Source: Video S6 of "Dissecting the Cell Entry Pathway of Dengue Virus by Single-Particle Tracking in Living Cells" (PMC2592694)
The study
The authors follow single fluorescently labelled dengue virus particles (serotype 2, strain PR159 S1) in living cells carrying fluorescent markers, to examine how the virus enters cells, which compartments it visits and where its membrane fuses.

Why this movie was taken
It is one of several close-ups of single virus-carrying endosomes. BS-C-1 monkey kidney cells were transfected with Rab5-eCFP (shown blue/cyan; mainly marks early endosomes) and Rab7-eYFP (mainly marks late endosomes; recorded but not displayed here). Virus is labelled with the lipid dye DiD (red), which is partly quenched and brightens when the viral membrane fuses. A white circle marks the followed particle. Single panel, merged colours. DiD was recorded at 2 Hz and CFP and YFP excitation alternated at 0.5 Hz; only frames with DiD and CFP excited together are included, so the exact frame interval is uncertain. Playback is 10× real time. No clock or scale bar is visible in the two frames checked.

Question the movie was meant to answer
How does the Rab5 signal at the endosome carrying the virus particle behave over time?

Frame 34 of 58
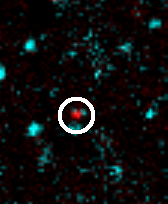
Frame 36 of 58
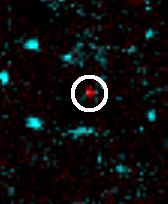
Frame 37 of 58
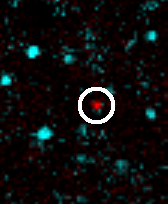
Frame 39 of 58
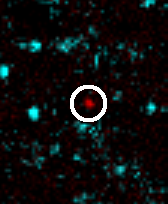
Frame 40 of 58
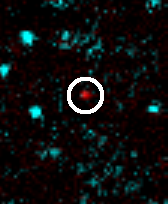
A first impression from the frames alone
The carrier shuttles back and forth along roughly one line between similar turning zones. The notes treat these moves as separate runs with little directional persistence. On the contact sheets most of the larger moves lie on one oblique axis. One set of turns falls near the same place (about frames 36, 40-41, 44-46 and 49) and the opposite set clusters more loosely (about frames 34, 38, 42-43, 48 and 53). The span is roughly half a marker circle. A bright early endosome on the far side stays almost fixed over the same period. Opposing motors on one microtubule with obstacles or tethers at each end could do this; so could a moving microtubule or an elastic tether. The positions are rough readings, and some frames are not shown.

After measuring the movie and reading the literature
Virus-carrying compartment shuttles along one straight line
After losing most of its early-endosome marker, the compartment carrying one dengue virus runs back and forth along a single straight line for about 45 seconds, probably on one cell track, but it does not clearly turn round at two fixed points.

What cannot be tested comes first: microtubules, the ER and the full 2-Hz track of Video S6 are not available, and there is one carrier. The mechanism is therefore inferred.

What is seen: while rich in Rab5 (frames 1-23) the virus-carrying compartment wanders in small, nearly isotropic steps. Long moves begin at frames 23-25, and in 34->35 it jumps sideways. From frame 35 to 58 it stays on one straight line: SD 9.4 px along, 1.8 px across, step-variance ratio 14, no detectable curvature. With an inferred scale near 0.037 um per pixel the track is about 1.15 um long and 65 nm wide. Nine of 15 consecutive larger steps reverse. Isotropic walks rarely look this linear, even allowing for the choice of window. Neighbouring Rab5 endosomes do not share the motion, and no uneven sampling was found. So 'one line' holds, starting at frame 35.

'Similar turning zones' does not hold up. Four upper turns fall within SD 1.9 px, but shuffled frames do as well 17% of the time. Four lower turns scatter (SD 6.6 px), with an overshoot at frame 53, and the data fail a test that simulated two-ended shuttling passes 99% of the time. Stopping at frame 52 makes both ends look tighter, and the 10-s hint in the autocorrelation also changes with the window.

The best explanation, at about 70%, is ordinary bidirectional motor transport on one microtubule or thin bundle with chance reversals. Evidence against certainty: at 2-s sampling there is no directional persistence, so passive sliding along a line fits the step correlations equally well. A moving filament, a tether or a barrier at one end also remain possible.

It did not clearly repeat. Three short movies (S4, S5, S7) had no qualifying stretch. S2 and S3 had windows that passed the filter, but the seven plotted do not show repeated full passes on one line.

The passages of the source that I read and Figure 3 use this clip only for gradual Rab5 loss. The behaviour is known elsewhere: 'bidirectional movement along the same microtubule' is a named class for a coronavirus in monkey kidney cells, with roadblocks discussed; polyomavirus often does it on an identical microtubule; opposing motors reverse vesicles in a purified system. I rate the line and reversals real, the fixed ends unproven, the biology already known and the interest low.

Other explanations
1. Obstacles or tethers at both ends: about 7%. For: upper turns SD 1.9 px; both ends moderately tight up to frame 52. Against: scattered lower turns, frame-53 overshoot, shuffle P 0.17, fails the two-fixed-end test. A barrier at the upper end alone is not excluded.
2. Whole-filament sliding or bending, or an elastic tether, carrying a passive endosome: about 11%. For: one line, hint of a 10-s return. Against: the Rab5 endosome to the right steps only 3.2 px rms and is uncorrelated (r -0.28, -0.22, n 17), though a local filament could still move.
3. Passive one-dimensional diffusion in a channel or along a filament: about 9%. For: step autocorrelation is indistinguishable from it. Against: amplitude 2.7 times the same carrier's earlier steps.
4. Isotropic confined diffusion: about 2%.
5. Artefact (drift, uneven timing, localisation noise): about 1%. Common steps of other spots 1.2-1.5 px per axis against 4.3 and 9.1 px for the virus, uncorrelated, but only 11 frames compared. No 2-5-frame period in the background. In S2/S3 the blue channel refreshes every 4 movie frames, implying uniform 2-s spacing in S6 (inferred).

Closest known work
PMC7872075 (opened, passages), nearest: single porcine epidemic diarrhoea virus particles in monkey kidney Vero cells with labelled microtubules and motors; 'bidirectional movement along the same microtubule' is one of five classes, and roadblocks are discussed as a cause of reversal. Same: a virus going both ways on one track. Differs: another virus, track visible, no turning-point test in the passages read. Left as new: only that a dengue carrier does this after Rab5 loss, in one case.
PMC4014599 (opened): polyomavirus moves both ways, 'often along an identical microtubule', with back-steps and slow limited-space movement up to 0.3 um/s.
PMC9845747 (opened): review; endosomes move bidirectionally along microtubules while repeatedly contacting the ER.
PMC10662051 (opened): purified dynein and kinesin-3 on vesicles reverse without regulators.
PMC9035719 (opened): keyword passages gave nothing relevant.
PMC3167862 (abstract only): automated tracking of dynein-driven early endosomes.

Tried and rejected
Drift or common motion (uncorrelated). Uneven burst sampling (no periodicity). Track curvature (none). Two fixed turning points (fails against a simulated positive control). A firm 10-s oscillation (window-dependent). Motor runs proved by persistence (not distinguishable from passive 1-D motion). My earlier statement that S2 and S3 repeat the shuttling: withdrawn after plotting the stretches. Image smear: DiD spot 2.33 px along against 2.21 across, slight blur only. Needed but impossible here: S6 at its full 2 Hz, microtubule or ER images, motor or microtubule drugs.

